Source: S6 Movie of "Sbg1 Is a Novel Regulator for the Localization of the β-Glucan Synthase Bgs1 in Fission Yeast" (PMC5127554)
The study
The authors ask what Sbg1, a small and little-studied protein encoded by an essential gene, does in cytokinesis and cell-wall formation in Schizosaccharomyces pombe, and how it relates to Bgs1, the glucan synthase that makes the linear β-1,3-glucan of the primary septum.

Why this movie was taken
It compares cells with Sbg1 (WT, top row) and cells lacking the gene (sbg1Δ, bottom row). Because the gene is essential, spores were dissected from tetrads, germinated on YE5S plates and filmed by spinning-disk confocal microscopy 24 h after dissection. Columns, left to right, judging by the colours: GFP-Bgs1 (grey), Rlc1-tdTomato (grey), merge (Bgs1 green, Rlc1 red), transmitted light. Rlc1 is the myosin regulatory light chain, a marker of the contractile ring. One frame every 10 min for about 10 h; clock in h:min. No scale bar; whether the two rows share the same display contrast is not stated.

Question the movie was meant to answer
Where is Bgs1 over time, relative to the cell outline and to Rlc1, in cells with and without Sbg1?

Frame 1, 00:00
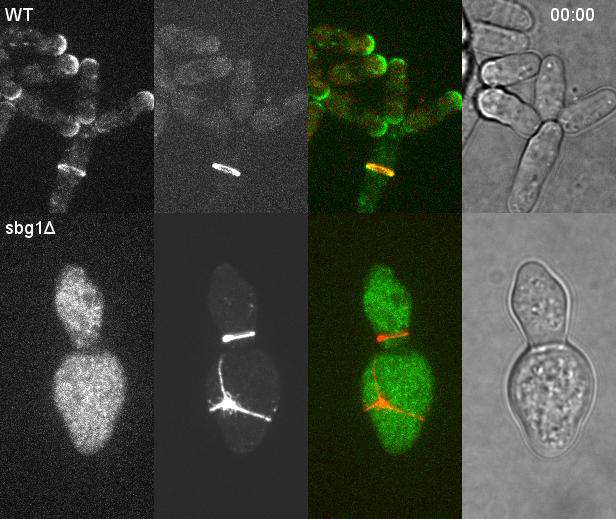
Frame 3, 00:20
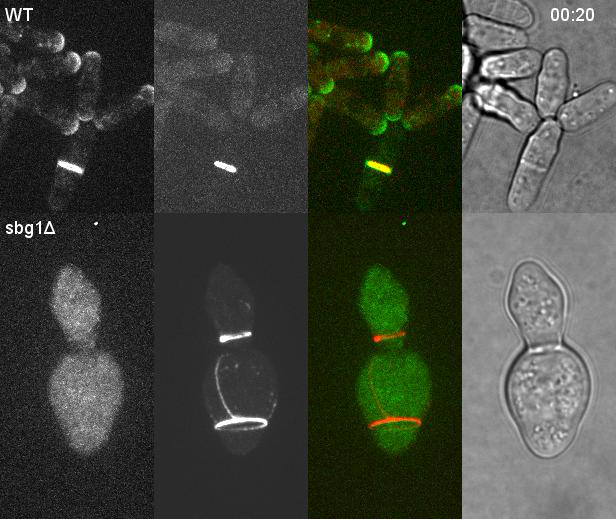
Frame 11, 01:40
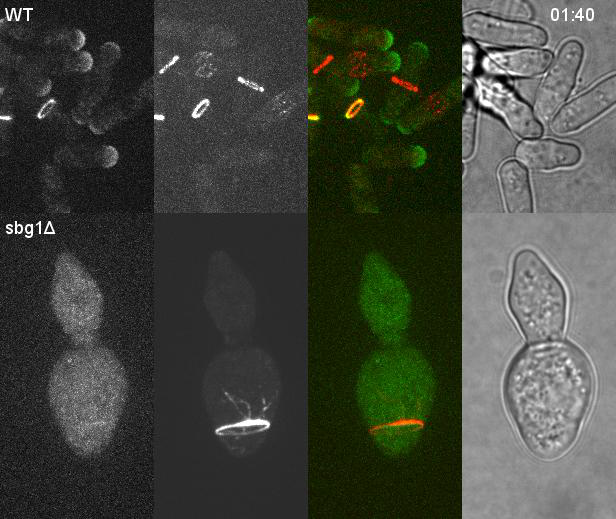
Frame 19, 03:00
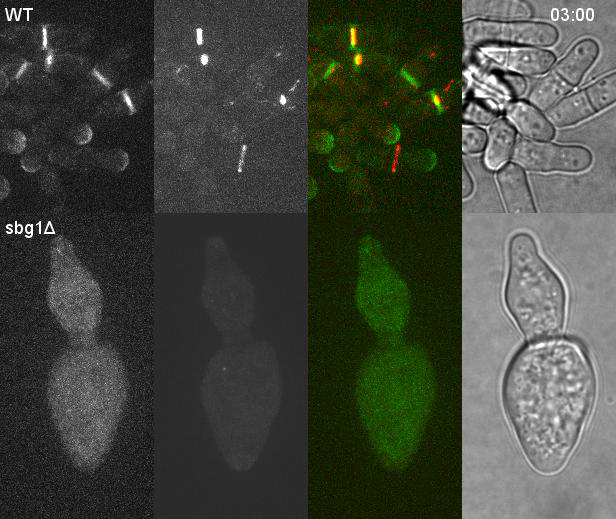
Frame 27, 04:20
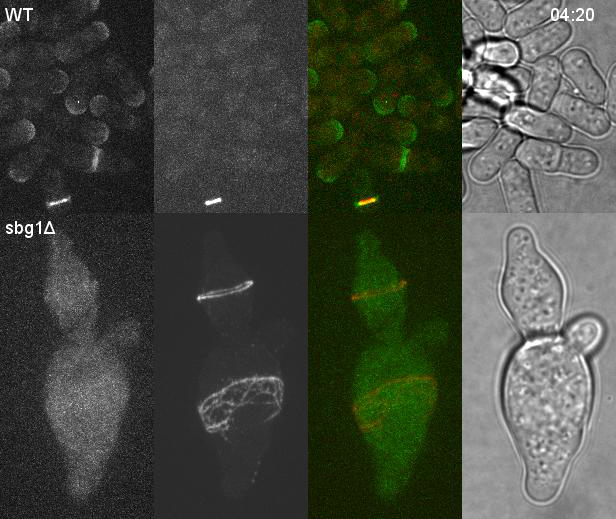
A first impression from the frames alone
Stalled rings collapse toward the edge opposite to where myosin was first densest. Frames: the neck ring has a bulbous dense end on one side until 01:00, but its remnant at 01:20 lies toward the other side. The later upper ring is densest at one edge from 05:40 to about 07:00, has a bright stretch partway along at 07:20, is densest at the opposite edge by 07:40 and collapses there by 08:00. The first large ring has its long cable attached on one side and later collapses on the other. Inference: myosin may flow along the circumference of a ring that cannot constrict, so the sparse or newly loaded side, not the first dense side, becomes the final anchor. Edge-on projection could exaggerate the density at the edges.

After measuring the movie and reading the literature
Stuck division ring's myosin clump shifts, then collapses
In one fission yeast cell lacking Sbg1, a dense clump of myosin on one of five division rings that could not close appeared to travel along the ring, over less than an hour, to a smaller clump at the other edge, where the ring then collapsed.

What could not be tested comes first: this is one cell, filmed every 10 min, with no z-stacks, no photoconversion and no actin marker. Cause and mechanism are therefore inference.

The contractile ring of a cell lacking Sbg1 assembles but cannot close. The first reader proposed that such rings collapse opposite to where myosin was first densest. Of five rings that collapse in this cell, two clearly do so: the upper ring and the neck ring. A third goes from left-heavy to right, but early brightness there is confounded by crossing rings; two only drift along an arc. Four of five end right or right of centre, so a side preference of this cell is not excluded. In S2 a small ring gathers where it was already brightest, and in S3 a ring keeps one dense end for hours. I do not keep the rule. Nor does 'collapse onto the currently densest spot' hold throughout: 4 of 6.

What I keep is one event, in 1 of 5 rings. The upper ring forms evenly, then 60% of its signal gathers in the right third. From 07:00 to 07:30 a dense bar leaves the right edge and by 07:50 has joined a smaller focus at the left edge, its peak moving along the chord. By 08:00 the ring is a blob there. Mixing an early and a late frame with an even ring does not reproduce frames 44-46: an excess remains at 0.76, 0.65 and 0.40 of the chord, 510-600 against 50-295 in the other frames tested. Rigid rotation does not fit, because the left edge only gains and the bud stays still. Three results go against a pure-travel reading: the left edge doubles before the bar moves, the overall fit error does not discriminate, and Bgs1 cannot be followed during the move. So travel plus some loading at the left is the fairest description.

My reading (inference) is contractile coarsening: foci move and merge, and the thinned arc gives way. The nearest paper I opened shows myosin clusters rotating in fission yeast rings, even in a Bgs1 mutant; another shows myosin merging in isolated rings without turnover. Left as new is one large focus crossing between ring edges just before a live ring collapses. The source paper's Fig 1, 4, 5, 6 and S2, S4, S6 Figs report stalled, sliding and disassembling rings, without this. Fast z-stacks of many sbg1Δ rings would decide.

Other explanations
1. Loading at one edge and loss at the other, without travel (about 20% alone). For: left edge doubles before the bar moves; cables touch the ring. Against: the mid-chord excess moves 0.76 -> 0.65 -> 0.40, 510-600 against 50-295 in the other frames tested. Likely contributes. Fully open for the neck ring. A cable fusing mid-ring at three successive places is a variant I cannot exclude.

2. Rigid rotation of cell or ring (about 5%). Against: left edge only gains (6,201 to 26,540, frames 38-48) while the bar approaches; the neck bud stays put. Ring depth is not available, so it is not fully excluded.

3. Edge-on projection (under 5% for the upper ring): brightens edges, cannot make a moving mid-chord peak.

4. Side preference in this cell. For: 4 of 5 rings end right or right of centre, so 'opposite' and 'right' are not separable. Against: the upper ring ends left. Open.

5. Chance and choice after the fact: 2 clear switches among 5 rings do not differ from what two edges would give. Not excluded for the rule.

6. Drift or splice: image shifts about 1 px per frame at frames 7-8 and 43-49. Unlikely.

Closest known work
Nearest: PMC4932180 (Wollrab 2016, opened by keyword). Fission yeast myosin clusters rotate both ways in one ring, before and during constriction, about 0.7 µm in 20 s, also in cps1-191 (Bgs1 mutant). Same: myosin clusters moving along the ring without wall growth. Left as new: one large focus crossing between edges in under an hour, just before collapse at the merged site, n = 1 ring.

PMC9618044 (opened by keyword): in S. japonicus ghosts without turnover, myosin foci move, merge hierarchically; rings shorten or sever. Same process class; differs in being isolated rings.

PMC5066963 (sister Sbg1 paper, opened by keyword): 72% of sbg1Δ spores' rings disassemble; no density around the ring in passages read.

PMC12132425 (opened by keyword): collapsing, fraying rings in pmo25 and bgs1-191 pmo25; bgs1-191 rings alone mostly stable over 70 min; no collapse side in passages read.

PMC4489101 and PMC3419747, opened by keyword: sliding, disassembly or stress collapse with Bgs1 defects; no travel in passages read.

PMC5584170: abstract only, clustering when actin polymerization is blocked.

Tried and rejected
The rule 'collapse opposite to the first dense side': rejected as unproven (2 of 5 clear, S2 ring against, S3 never switches). The simpler rule 'collapse onto the spot densest in the frame before': also fails, 4 of 6. Ellipse unwrapping of the first large ring: saturated, direction flat until frame 13, so it does not support smooth travel. Fitting the later pair failed on a script error and was replaced by half-box ratios. Near and far arcs of the upper ring could not be told apart (offset at the peak under 1 px from frame 28), so direction of circulation is untested. A wide neck box was contaminated and redone. GFP-Bgs1 maxima coincide with the bar at the right edge (frames 37-42) and the left blob (48-51) but are not above noise during travel, so Bgs1 does not confirm the movement. Overall fit error in the two-site test did not separate frames 44-46 from 36-39. No pixel size is given; about 0.14 µm per pixel is a rough inference from WT ring lengths.

